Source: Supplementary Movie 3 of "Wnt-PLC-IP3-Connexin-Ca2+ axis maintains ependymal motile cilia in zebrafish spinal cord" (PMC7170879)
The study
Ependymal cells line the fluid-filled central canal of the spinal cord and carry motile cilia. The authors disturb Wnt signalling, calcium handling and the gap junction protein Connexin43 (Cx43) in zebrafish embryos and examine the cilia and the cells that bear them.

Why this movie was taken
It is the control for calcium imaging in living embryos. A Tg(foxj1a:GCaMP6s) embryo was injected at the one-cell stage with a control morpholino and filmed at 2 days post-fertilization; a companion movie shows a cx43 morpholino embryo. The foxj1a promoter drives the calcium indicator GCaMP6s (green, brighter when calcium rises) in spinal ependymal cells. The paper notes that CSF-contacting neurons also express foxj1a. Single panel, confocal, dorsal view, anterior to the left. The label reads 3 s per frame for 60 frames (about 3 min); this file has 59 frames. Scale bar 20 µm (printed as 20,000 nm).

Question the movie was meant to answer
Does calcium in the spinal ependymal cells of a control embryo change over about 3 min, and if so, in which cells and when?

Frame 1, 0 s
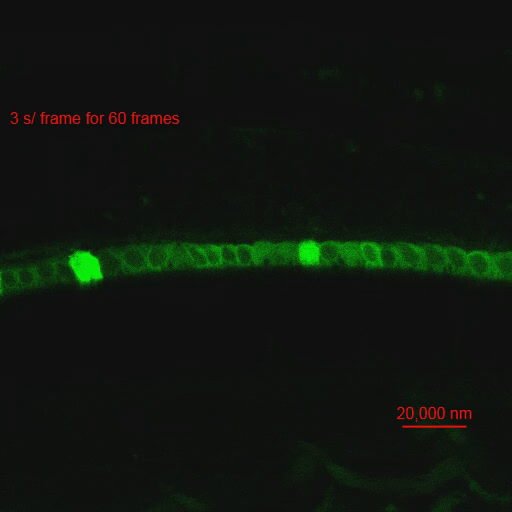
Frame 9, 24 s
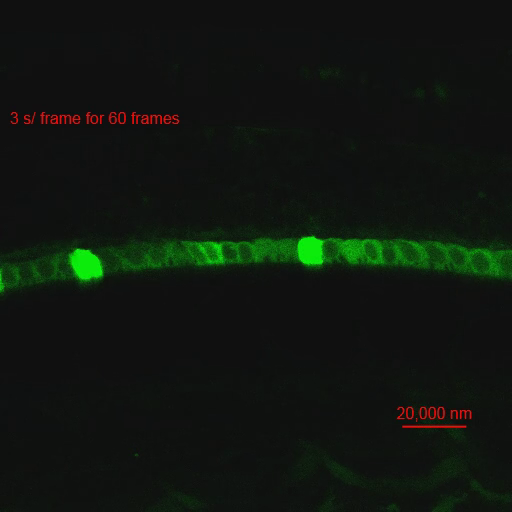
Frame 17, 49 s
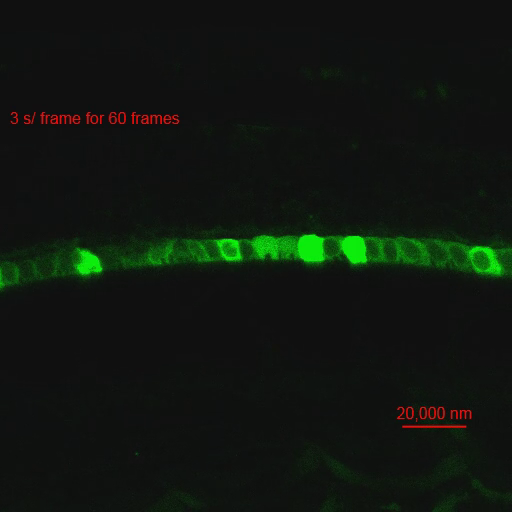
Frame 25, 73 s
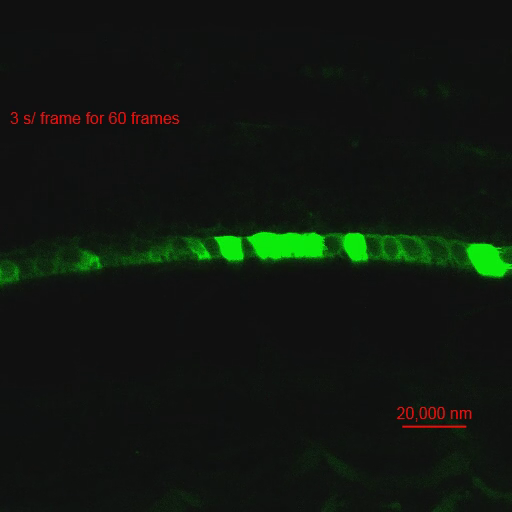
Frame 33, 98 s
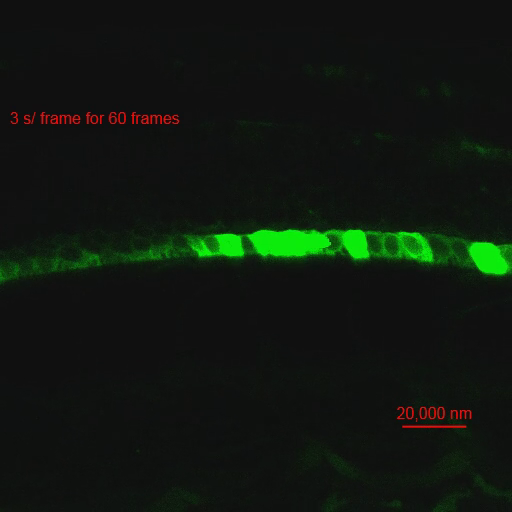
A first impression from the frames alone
Neighbouring cells appear to signal in opposite phase. Frames: the ringed cell behind the second posterior neighbour has a fairly bright cytoplasmic rim from 0 to about 27 s. It dims as that neighbour saturates at 37-43 s, stays the dimmest cell there for nearly two minutes, and brightens again only from about 162 s, as the neighbour falls from saturation. The round cell behind the sustained cell also stays dim while that cell is high. It brightens around 92-110 s, as the sustained plateau ends, and never saturates. Inference: a bright cell might restrain its neighbour by depleting a shared messenger or extracellular calcium, closing junctions when its own calcium is high, or releasing an inhibitory signal. The notes treat these cells as delayed followers, but suppression followed by release fits as well. Main alternative: both dim cells lie on the side of a saturated cell where ragged detector tails appear, so detector undershoot along the scan line could darken them.

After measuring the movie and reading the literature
Neighbouring canal cells show no general calcium opposition
In one zebrafish embryo, one cell in the row lining the spinal canal dimmed as the cell beside it lit up, but it brightened again while that neighbour was still bright, and across the row neighbours were no more opposed than cells further apart.

Against the idea first: when a cell in this row turned on, its neighbours usually did not dim. Of 14 neighbours not yet bright, 8 brightened, 4 stayed level and 2 dimmed; cells further away dimmed at a similar rate, 13 of 141. The tests that would settle restraint, silencing a bright cell or reversing the scan, cannot be run on this file.

What is seen. The ringed cell's first dimming is real. It drops from 136 to 108 grey levels in three frames around 37 s, just as the cell in front surges, and reaches 76 near 80 s. Detector undershoot should be worst beside the bright cell; the loss is larger on the far side and stops at the ringed cell's border. A shared decline in five distant cells, probably focus, deepens the slow part.

The rest of the description is wrong. The ringed cell returns to 131 at 116 s, falls to 90 at 147 s and rises to 150 at 171 s, while its neighbour stays clipped until about 159 s and near clipping afterwards. Clipping hides what the neighbour does above that level. The round cell starts to brighten about 27 s before the sustained cell declines, so that decline cannot be its trigger.

Across 20 adjacent pairs, correlations match shuffled ones (0.191 against 0.194). On unclipped frames, 6 of 19 adjacent pairs are clearly negative, against 26% of non-adjacent pairs. The opposed changes in the first pair look striking alone, but not after allowing for its selection (P = 0.61).

What speaks for restraint: both dimmed cases are the same ringed cell, once when each flanking cell surged. That is one cell, in one embryo, and remains untested. In the single cx43-depleted movie, the neighbours of the one firing patch rose or stayed level.

The paper plots these cells as numbers 7-10 in Fig. 4j, including the ringed cell's dip and recovery beside a steadily bright neighbour, and the traces agree at 60 and 120 s. Its text describes propagation and coordination. Supplementary Fig. 16 adds three control embryos with too few time points to judge phase.

Best reading, about 80% for this embryo: neighbours change at different times without a general rule of opposition. Why is inferred only; uneven delays occur in other coupled chains, and some cells may be CSF-contacting neurons, which are spontaneously active. I no longer claim that every cell oscillates: 17 of 21 show a single peak.

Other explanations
1. True restraint of a cell by a bright neighbour: about 10%. For: the ringed cell's two dips (0.81 and 0.66 of prior level after correction); a cell left of another firing cell (x~211-217) falls 19% raw, 9% corrected. Against: 8 of 14 neighbours rise; chance-level rate; recovery under a still-clipped neighbour; the row-wide tests. Not testable here: perturbing the bright cell. 

2. Detector undershoot: about 3% as main cause. For: bright ragged tails on the right show detector lag. Against: the ringed cell's loss grows away from the saturated cell (-7 to -22 at x 366-369, -44 at x 376-377) and ends at its border (+9 at x 382); its second dip comes with saturation on its other side. Reversed scanning could not be run. 

3. Shared focus drift: contributes. Five distant cells fall to 0.81 of baseline near 82 s, then recover; it cannot make the abrupt step or second dip. About 5% as sole cause. 

4. Ringed cell is a CSF-contacting neuron: about 15%, overlaps with the main reading, no marker to test it.

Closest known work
Nearest, PMC7170879 (opened, source): same movie and cells, propagation claimed, four time points plotted. Left as new here: only the continuous traces and the negative test of opposition. 
PMC3531288 (opened, passages): in chains of cultured endothelial cells, cell-to-cell delay is highly variable and colliding waves stop at refractory cells. Same: uneven recruitment along coupled cells; differs: stimulated, cultured, faster. 
PMC6143598 (opened, passages): CSF-contacting neurons are spontaneously active in 24-30 hpf zebrafish. Same: possible active cells in this row; differs: neuron driver and earlier stage. 
PMC13655181 (abstract only): antiphase alpha and beta cells in islets, distinct cell types. 
PMC5317010 (abstract only): local calcium spikes among neighbouring cells in Drosophila discs.

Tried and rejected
Halo as unclipped proxy: flat at about 17-23, useless; saturated fraction used instead, only partial. 
Circular shifts for the two named pairs gave P of 0.02 and 0.04 for levels and 0.0 for pair A's changes; the change result does not survive correction for choosing the pair (P = 0.61); the level results were not corrected. 
Pair A on frames where both are unclipped: r = -0.20 from 13 frames, inconclusive; pair B -0.19 from 18 frames. 
My first draft said each cell runs its own oscillation; peak counts do not support that, and it is withdrawn. 
The +0.65 for pair A relies on saturated area, which blur and row thinning could affect. 
A check crop missed the cells. Top-rim traces were too noisy. Movie 4 fixed columns drift, so only early frames were used.

